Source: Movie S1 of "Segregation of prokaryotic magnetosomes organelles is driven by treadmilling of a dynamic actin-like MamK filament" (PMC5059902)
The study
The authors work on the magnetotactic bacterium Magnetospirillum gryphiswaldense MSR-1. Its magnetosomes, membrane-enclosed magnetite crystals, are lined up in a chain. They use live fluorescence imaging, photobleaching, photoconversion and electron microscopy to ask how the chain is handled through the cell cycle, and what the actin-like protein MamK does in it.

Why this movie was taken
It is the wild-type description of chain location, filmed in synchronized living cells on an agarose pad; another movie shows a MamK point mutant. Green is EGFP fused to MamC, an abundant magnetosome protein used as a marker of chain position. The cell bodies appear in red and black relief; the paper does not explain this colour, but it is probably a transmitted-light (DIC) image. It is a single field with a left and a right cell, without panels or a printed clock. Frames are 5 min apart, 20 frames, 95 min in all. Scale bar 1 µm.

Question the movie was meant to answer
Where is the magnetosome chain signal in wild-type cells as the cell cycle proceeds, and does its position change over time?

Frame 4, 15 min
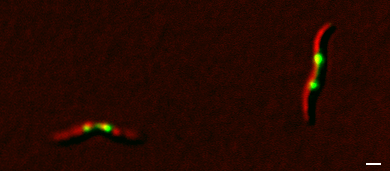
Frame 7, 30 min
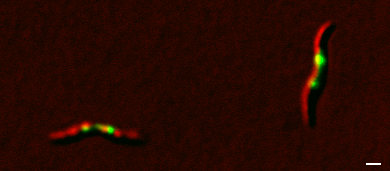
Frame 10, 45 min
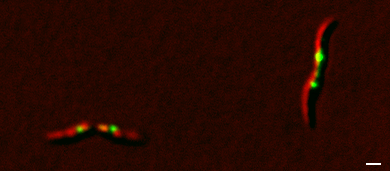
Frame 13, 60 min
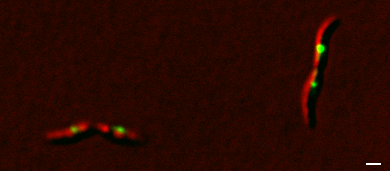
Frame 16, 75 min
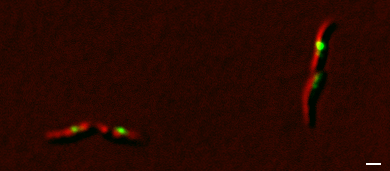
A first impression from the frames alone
Chain halves move actively from mid-cell toward the future daughter centres before any clear constriction, then stop. In the frames, the two MamC groups go from about 2.2 to about 3.1 µm apart in 15 min while the cell barely lengthens. Both groups approach their own poles, then stay near the prospective daughter centres. Growth between the groups would separate them without bringing them closer to the poles, so this looks like directed relocation. It solves the placement problem before septation: each daughter gets a centred compass. Transport by dynamic MamK is the likely cause, but MamK is not visible here.

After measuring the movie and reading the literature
Split magnet chains slide toward future daughter-cell centres
As a magnetic bacterium prepares to divide, the two halves of its magnet chain move apart through the cell faster than the cell grows and slow near the middle of each future daughter, as the source paper already reports for this same cell.

What could not be tested comes first. MamK is not visible in this movie, no wild-type replicate movie or mamK-deletion time-lapse was supplied, and there is no membrane dye. The cause, and the claim that movement precedes any constriction, therefore stay open.

Magnetospirillum gryphiswaldense must cut its single magnet chain at division and give each daughter a centred half. In the left cell the two halves go from 1.91 to 2.87 µm apart between 45 and 60 min while the cell lengthens by 0.1 µm. Both come nearer their own poles. Growth placed wholly between them would give only 2.01 µm. The transmitted-light image is steady to a quarter of a pixel. Internal refractile marks shift by 0.08-0.15 µm in that step, the green peaks by 0.35 and 0.48, and in both arms green crosses a mark during the movie. Separation then levels off near 3 µm, slightly on the septum side of the daughter centres.

Several measurements limit this. One left-arm mark moves 0.49 µm over the movie, so the fiducial test is clean only on the right. In the second cell, separation from 25 to 60 min is no more than growth could give; it exceeds growth during the main step and over 95 min. All 4 halves end nearer their poles, but only 3 of 4 approach them during the main step. Separation also starts before frame 10, and a notch at the bend deepens by 40-45 min, so 'before any clear constriction' is dropped in favour of 'before cytokinesis is complete'.

The source paper says this about the same cell: repositioning at 18.4 nm/min, mostly before completion of cytokinesis. Its Fig. 1a gives 1.1 to 3 µm and 1.5 to 3 µm for the two cells, matching my 1.07 to 3.00 and 1.44 to 2.98. Fig. 1e and S1D show slower movement in MamK D161A. In the D161A movie one chain keeps its inner edge at the septum for 250 min, though it never spans both halves and is not a matched control.

MamK as driver is the authors' model. Two of their own data sit awkwardly with it at this stage: MamK flows from poles towards midcell (Fig. 7), whereas the chains leave midcell before new poles are finished; and 68% of mamK-deletion cells still have midcell chains (S2). I put the driver at about 65%.

Nearest outside case: AMB-1 lacking mcaA, which makes the same move after cytokinesis. What remains new is a staggered departure of halves in two cells, too little to count. Verdict: real, and the paper's own result.

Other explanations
1. Growth between the halves: cannot account for the left cell (2.01 predicted, 2.87 seen, and pole distances fall). It can account for the right cell's separation from 25 to 60 min (2.12 predicted, 2.18 seen), but not for 40-45 to 60-65 min or the whole movie. Sole cause: left about 3%, right about 10%.
2. Whole cytoplasm moving outward: marks move 0.08-0.15 µm against 0.35-0.48 for green at 45-60 min, but one left bump moves 0.49 overall. Contributor about 20%, sole cause about 4%.
3. Drift, misregistration, focus: red image steady, halves move in opposite directions. Focus was set by hand and may explain single-frame jumps such as 70 min. Sole cause about 2%.
4. Redistribution of signal: the trailing group at about +0.5 µm in the left cell fades or merges at 45-60 min, and the lower chain of the right cell dims and scatters at 65-80 min. Contributor about 20%, sole cause about 4%.
5. Another driver (nucleoid segregation, elastic or magnetic release) instead of MamK: untested; about 25%. The pole-to-midcell direction of MamK flow before cytokinesis leaves room for it.

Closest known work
Nearest: PMC5059902 (source, opened): same cell, motion, timing and proposed cause. Left over as new: only the internal-mark and growth-only checks, which are confirmations, and the staggered departure.
PMC9512821 (opened at passages): AMB-1 lacking mcaA moves chains to daughter centres at about 20 nm/min, synchronously and after cytokinesis; same movement, later timing.
PMC5550748 (opened at passages): AMB-1 chains static through division; restates that MSR-1 chains reposition before cytokinesis is completed.
PMC10653835 (opened at passages): restates MamK treadmilling as required for repositioning.
PMC6414705 (opened at passages): MamK treadmilling independent of PopZ; PHB and polyphosphate granules common in wild type (possible identity of the bumps, inference).
PMC3307741 (not opened, listed): simulation of magnetic interactions and active movement.

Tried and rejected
- Drift and frame duplication: rejected.
- Growth-only: rejected for the left cell; not rejected for the right cell from 25 to 60 min, rejected for its main step and whole movie.
- Red marks as fiducials: useful in the right arm, partly moving in the left arm. My first version used only some of the marks.
- Mask width for constriction in the left cell: unusable; notch depth ambiguous.
- Pole threshold 20: breaks the left-cell mask, discarded.
- S3 not quantified (crowded); S7 has no chain signal.

